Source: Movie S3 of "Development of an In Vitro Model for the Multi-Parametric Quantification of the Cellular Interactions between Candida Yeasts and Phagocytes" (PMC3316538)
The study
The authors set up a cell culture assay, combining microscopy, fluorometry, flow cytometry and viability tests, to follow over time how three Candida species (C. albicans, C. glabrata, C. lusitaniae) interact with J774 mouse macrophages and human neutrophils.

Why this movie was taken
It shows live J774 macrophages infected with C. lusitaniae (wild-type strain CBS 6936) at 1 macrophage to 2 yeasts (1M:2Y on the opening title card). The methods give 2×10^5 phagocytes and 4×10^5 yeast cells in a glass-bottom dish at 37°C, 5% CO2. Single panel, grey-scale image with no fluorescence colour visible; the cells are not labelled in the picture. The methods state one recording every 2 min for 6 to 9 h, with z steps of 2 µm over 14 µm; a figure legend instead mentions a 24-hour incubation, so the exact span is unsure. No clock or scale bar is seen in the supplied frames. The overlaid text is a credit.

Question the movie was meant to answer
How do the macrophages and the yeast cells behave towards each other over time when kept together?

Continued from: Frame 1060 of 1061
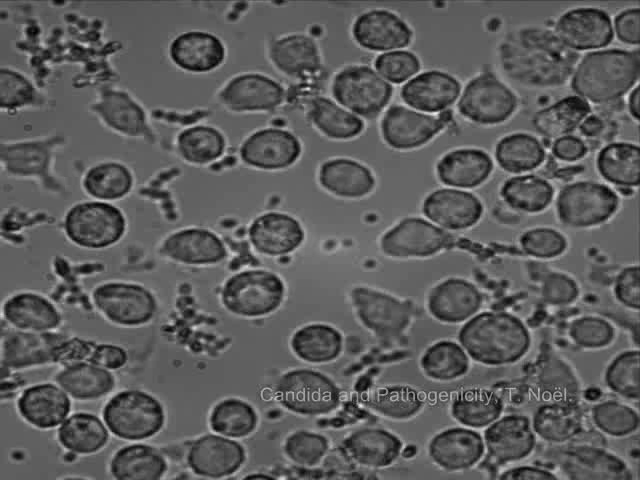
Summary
J774 macrophages search for and contact yeasts by actin-driven shape change, while *C. lusitaniae* buds among them. Times are frame numbers. The movie holds about 250 distinct images, each lasting about four frames; at the stated 2 min per image that is about 8.4 h, although no clock confirms it.

At frames 67-82 most yeasts were free single cells or budding pairs, and one macrophage stretched to a yeast, then rounded up with a yeast-sized inclusion. Between about 100 and 220 free yeasts nearly doubled (roughly 75 to 140 detected). They then fell by about a fifth to a quarter by 440, so losses outpaced budding for a time. From 595 onward attached colonies grew between the macrophages, and between 751 and 886 one row went from four cells to about a dozen. Macrophages converged on rows and colonies at 595-751, but most yeasts there were displaced or covered rather than visibly engulfed; the central chain reappeared at the cells' edge by 757.

Most macrophages that turned refractile or granular later recovered (289-317, 511-735, 575-823). Lasting damage was seen in a few, after about 877. At 1060 branched colonies filled many gaps, without true filaments.

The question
The movie answers this partly. Macrophages reach toward yeasts and may engulf some: an early inclusion (82), the fall in yeast number before 440, and inclusions that travel with their host late on support uptake. But contact often leaves yeasts outside (226, 460, 736, 1060). Yeasts survive mainly by budding outside phagocytes, shown most clearly at 595 and 886, and remain mostly oval in rows and clumps. Neither side eliminates the other.

The movie does not show phagosome maturation, yeast killing, or whether yeasts multiply inside macrophages, because nothing is labelled and overlap can mimic uptake. A few macrophages appear to die (about 877 and 945), but no yeast is clearly seen bursting out. Drift, and undercounting inside clumps, prevent a reliable comparison of uptake and growth rates.

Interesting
1. Yeasts shift from single cells and pairs (226) to attached, branched groups (1060). Incomplete separation or early pseudohyphal growth could make targets too large to engulf. I am confident of the grouping, despite some drift, but not of protection. Stain walls and septa, then compare uptake of intact and gently dispersed clumps.

2. Macrophages divide during the encounter: one cell rounded, elongated and split into two blebbing daughters at 379-411, and the field went from about 55 macrophages at 237 to about 68 at 1023. Internalised *C. albicans* hyphae can block macrophage division (PMC3430961); a yeast that stays oval may spare it. Confidence is high for this one division, low for the cause of the increase, since cells also migrate. Track a nuclear label alongside fluorescent yeasts.

3. Macrophages can look dead for long periods, refractile, granular or ghost-like, and then spread and crawl again. Prolonged blebbing from actomyosin contraction could explain this, perhaps triggered by yeast contact or by division. Confidence is high that the changes reversed in three followed cells, low for the trigger. Use a membrane-integrity dye, annexin V and an actin reporter, with yeast-free controls.

